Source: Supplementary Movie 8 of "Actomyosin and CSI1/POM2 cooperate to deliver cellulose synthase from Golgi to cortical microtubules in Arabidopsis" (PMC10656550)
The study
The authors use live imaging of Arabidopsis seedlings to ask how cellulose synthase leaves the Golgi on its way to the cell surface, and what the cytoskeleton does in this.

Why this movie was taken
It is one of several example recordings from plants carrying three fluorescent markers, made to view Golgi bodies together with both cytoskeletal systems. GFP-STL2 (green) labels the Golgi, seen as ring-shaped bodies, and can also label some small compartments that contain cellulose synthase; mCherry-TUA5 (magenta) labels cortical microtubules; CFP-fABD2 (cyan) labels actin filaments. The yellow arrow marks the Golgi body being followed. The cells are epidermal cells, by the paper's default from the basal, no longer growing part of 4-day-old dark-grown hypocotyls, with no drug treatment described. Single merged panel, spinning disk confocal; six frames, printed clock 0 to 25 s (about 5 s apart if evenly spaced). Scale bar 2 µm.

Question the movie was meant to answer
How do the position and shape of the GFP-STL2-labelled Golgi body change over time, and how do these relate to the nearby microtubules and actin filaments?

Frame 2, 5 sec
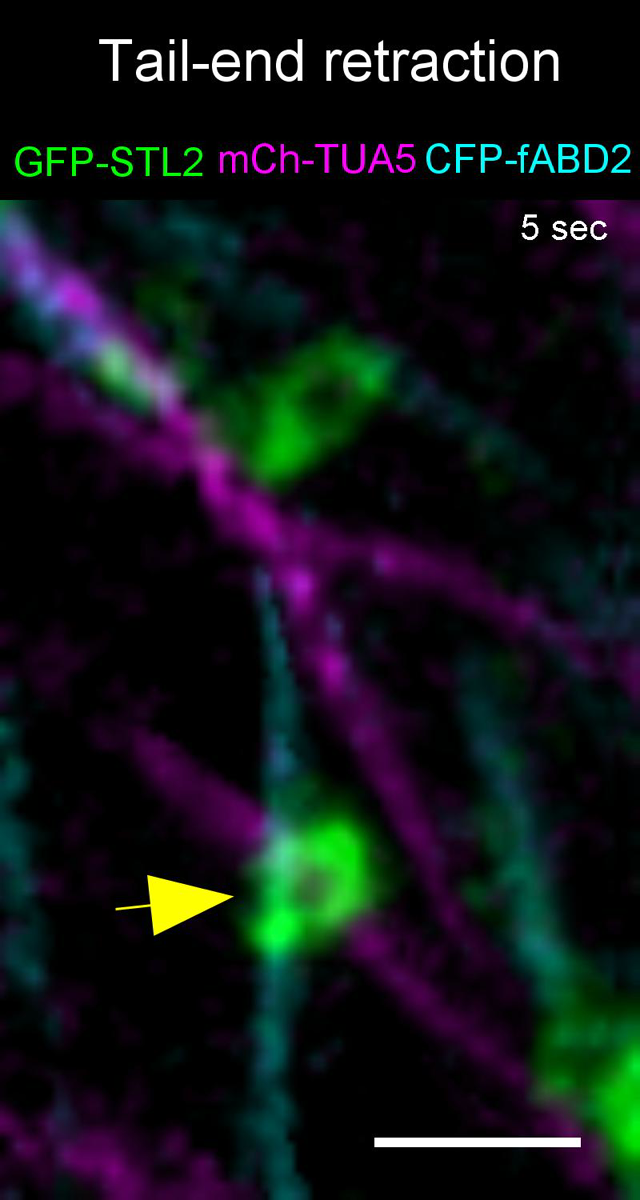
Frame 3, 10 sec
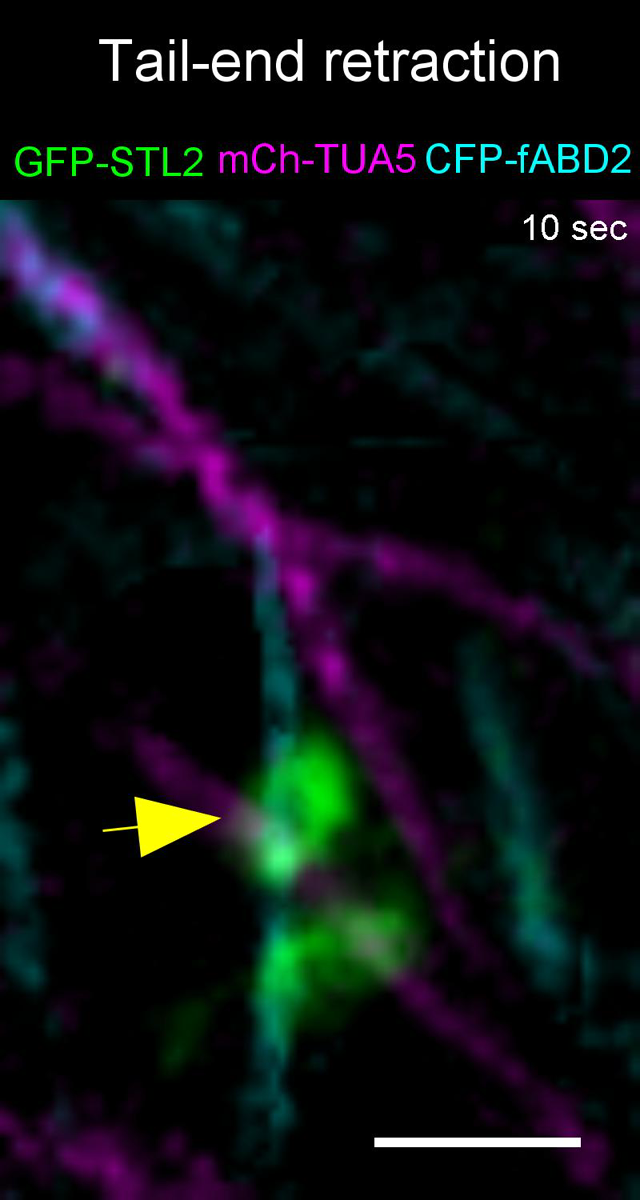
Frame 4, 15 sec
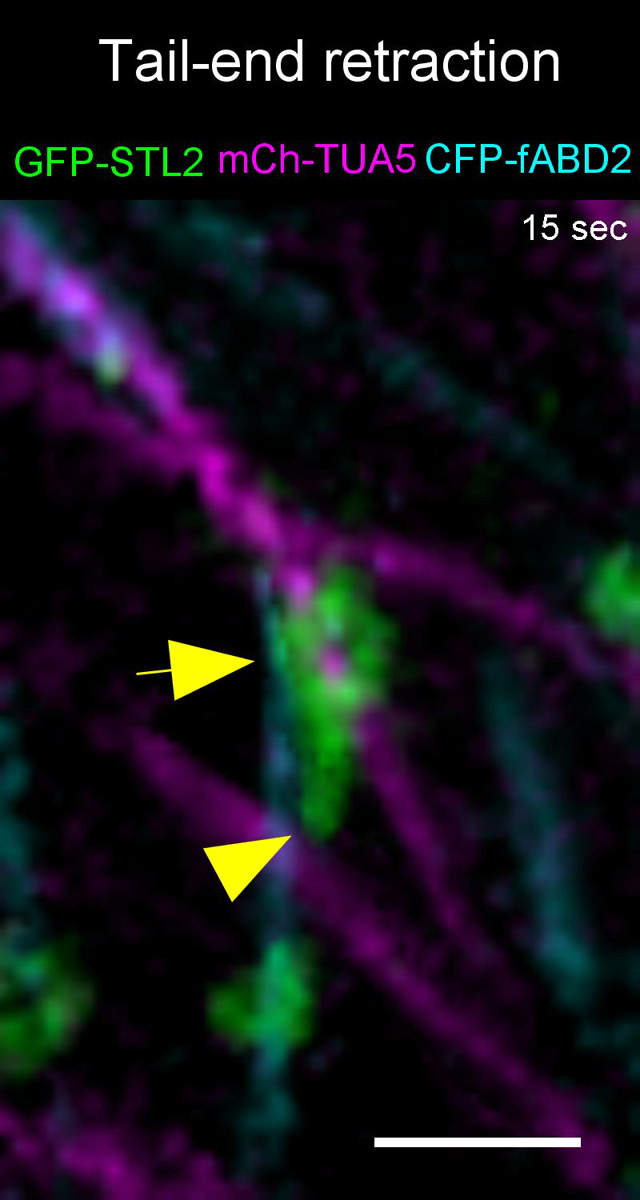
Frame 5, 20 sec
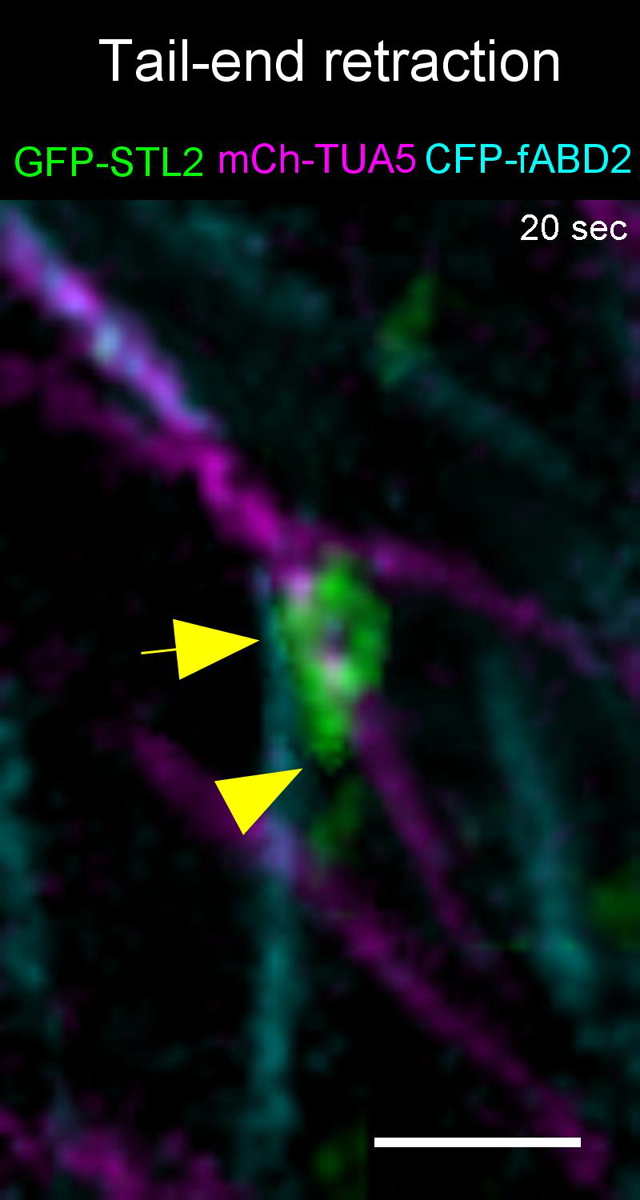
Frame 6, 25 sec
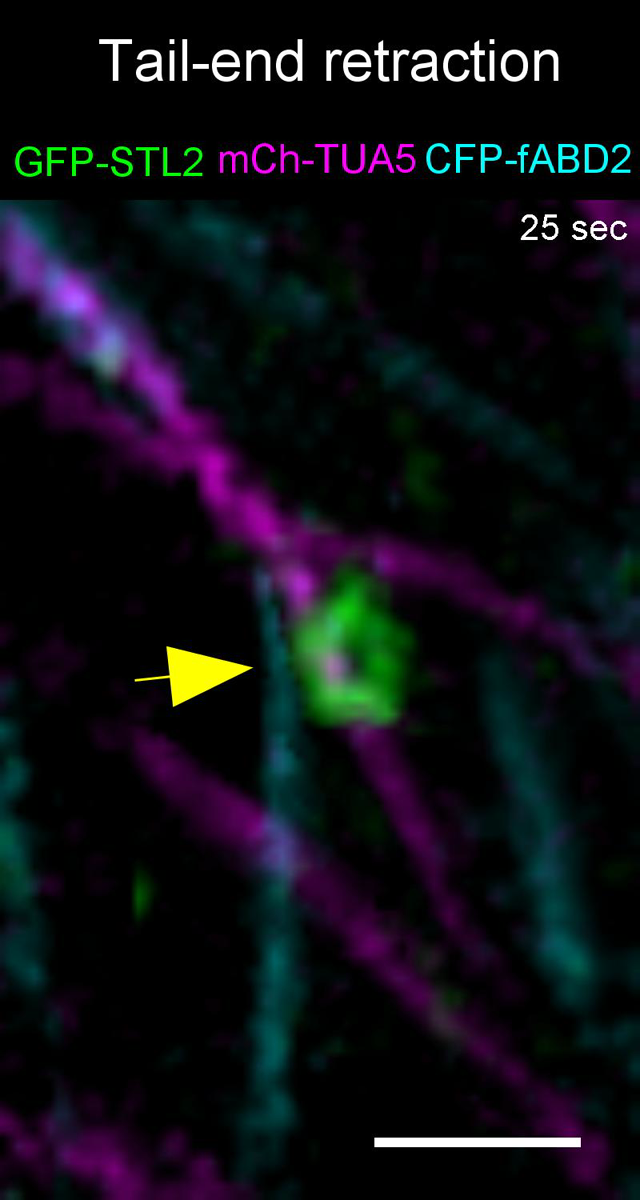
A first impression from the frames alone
The ring stops in the same interval in which the tail comes loose, so the hold may pass from the rear to the front. The frames show the ring advancing about 1.5 µm between 10 and 15 s while the stack stretches, then only about 0.15 µm by 20 s while the tail shortens by about 0.7 µm. If a constant pull acted against a rear tether, loss of the tether should free the ring to speed up. Instead the tail disappears toward a ring that is nearly at rest. Inference: either the actin pull ended as the tail let go, or the front became held, perhaps by the microtubule it now overlaps, and that hold let the tail come forward instead of the ring springing back. The movie's own caption calls this tail-end retraction. The stop of the front is a separate feature that a simple 'rear tether breaks' model does not predict. The ring repeats its fine pattern at 15–25 s, so its position then is weaker evidence than the tail's.

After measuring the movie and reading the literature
Golgi nearly rests while its tail pulls in
In one plant Golgi body the front is nearly at rest while its stretched tail shortens into it; this fits an ordinary Golgi pause, when the pause began was not filmed, and nothing shows that a hold passed from rear to front.

What cannot be tested comes first. The movie is one event in six frames; neither the moment of stopping nor that of tail release is recorded, and no movie opened perturbs microtubules or actin by drug. The cause of the stop is therefore untested.

What is seen is real. The ring steps 1.49 µm between the 10 and 15 s frames, then 0.16 µm, then 0.23 µm, mostly backward. Meanwhile the rear edge comes forward 0.72 and 0.34 µm, with the same trend at every threshold. Drift is negligible and no image block over the ring repeats.

The timing claim fails. At 15 s the tail is fully out, yet the ring is already within 0.16 µm of its later place, so it may have stopped before release. The same ring also made only a small step at 0-5 s, with no tail. The figure labels the 10-15 s interval as 0-10 s, so even the speed of the run is uncertain.

Front rest with the tail still attached occurs in 2 of 5 other movies. In Movie 7 the ring rests for 15 s before the tail breaks. In Movie 12 it stays within 0.36 µm along the pull axis for 16 s, though wandering 0.71 µm sideways, before the tail pulls in. Thus such rest does not require rear release. The other 3 of 5 do not show it: Movies 2 and 13 keep moving and Movie 9 reverses. Around release, Movie 12's ring creeps forward about 0.33 µm and returns; Movie 13's mutant ring moves on at about its earlier pace; 2 of 2 rupturing Golgi jump ahead. Behaviour at release varies.

Evidence for a microtubule hold is weak, not absent. Overlap of the ring with microtubules rises from 0.28 to 0.51 as it arrives, but was already 0.38-0.46 at the start. A front hold independent of rear release remains possible; a handover is not shown.

The simplest reading, about 65%, is a Golgi body that paused and whose weakly held tail then came in. Against a clean account, a faint streak is left where the tail was at 20 s and the ring does not gain green, so part of the tail may have broken or left focus.

The paper reports this event as tail detachment and retraction; Fig. 2a shows a nearly level ring, unmeasured. Golgi stop-and-go motion and pausing at microtubules are long known. What remains new is one measurement in one event.

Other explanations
1. Hold handed from rear to front (microtubule captures the ring): about 10%. For: ring disc on microtubule mask 0.50-0.51 at 15-25 s, up from 0.28 at 10 s; mean signal 19 to 36 (the mask is a time median and may contain some ring signal). Against: overlap was already 0.38 and 0.46 at 0 and 5 s, random mean 0.18; 2 of 5 other movies show front rest with the rear still attached. Needed test, oryzalin with fast imaging, cannot be run. A front hold that is independent of rear release is not excluded.
2. Pull ends as the tail lets go (linked stop): about 15%. For: small backward step 20-25 s in Movie 8. Against: in Movie 13 the tail end jumps 2.1 µm between 16 and 18 s while the ring moves 0.48 µm, against 0.57 µm just before. That is a mutant, n = 1.
3. Loss of a rear tether speeds the ring up: under 5% for Movie 8. It moves faster at rupture in 2 of 2 rupture movies (Movie 7, 0.19 to 2.05 µm per 5 s; Movie 2, 0.70 to 1.85), so the measure can detect a jump, but faster motion may equally cause the rupture. Movie 12 shows a small forward step near release.
4. Tail partly breaks, thins or leaves focus: about 8% as main account. For: faint streak at 20 s, ring gains no green; Movie 12 also shows a dim gap at 40 s. Against: the attached rear edge shortens in two steps.
5. Copied or repeated ring image: under 1%.

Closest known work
Nearest opened: PMC10656550 (source). Same event and retraction; ring arrest at release is not measured.
PMC3402901 (opened): review of stop-and-go Golgi movement (Nebenführ 1999), microtubules suggested for the stop phase, Golgi pausing at microtubules (Crowell 2009), pause frequency reported unaffected by microtubule depolymerization (Hamada 2012). Same: pauses; differs: no tails.
PMC3952479 (opened): review; CesA-containing Golgi pause at cortical microtubules. Same pause, no tail release.
PMC13680970 (opened): artificial anchoring of mitochondria and peroxisomes to cortical microtubules lengthens pauses.
Crowell 2009, Nebenführ 1999 and Hamada 2012 themselves not opened; PMC2700528, an id I had not verified, was not in the open collection.
Left as new: only a measurement, in one event, that the front is near rest while the tail shortens.

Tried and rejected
Repeated or spliced ring image: rejected. Stage drift: rejected. Threshold effect on front and rear: rejected. Ring meeting a microtubule for the first time at 15 s: rejected, overlap in all six frames, although it does rise. Segmented rear edge in Movies 7 and 12: unreliable because thin tails fall below threshold; authors' arrowheads used for tail ends, centroids for the body. Fixed-box ring-hole search failed, redone around the centroid. Last Movie 13 step merges with a neighbour, not used. My first draft said Movie 12's ring stayed in a 0.5 µm band; this holds only along the pull axis (0.36 µm), with 0.71 µm sideways wander, and is corrected.

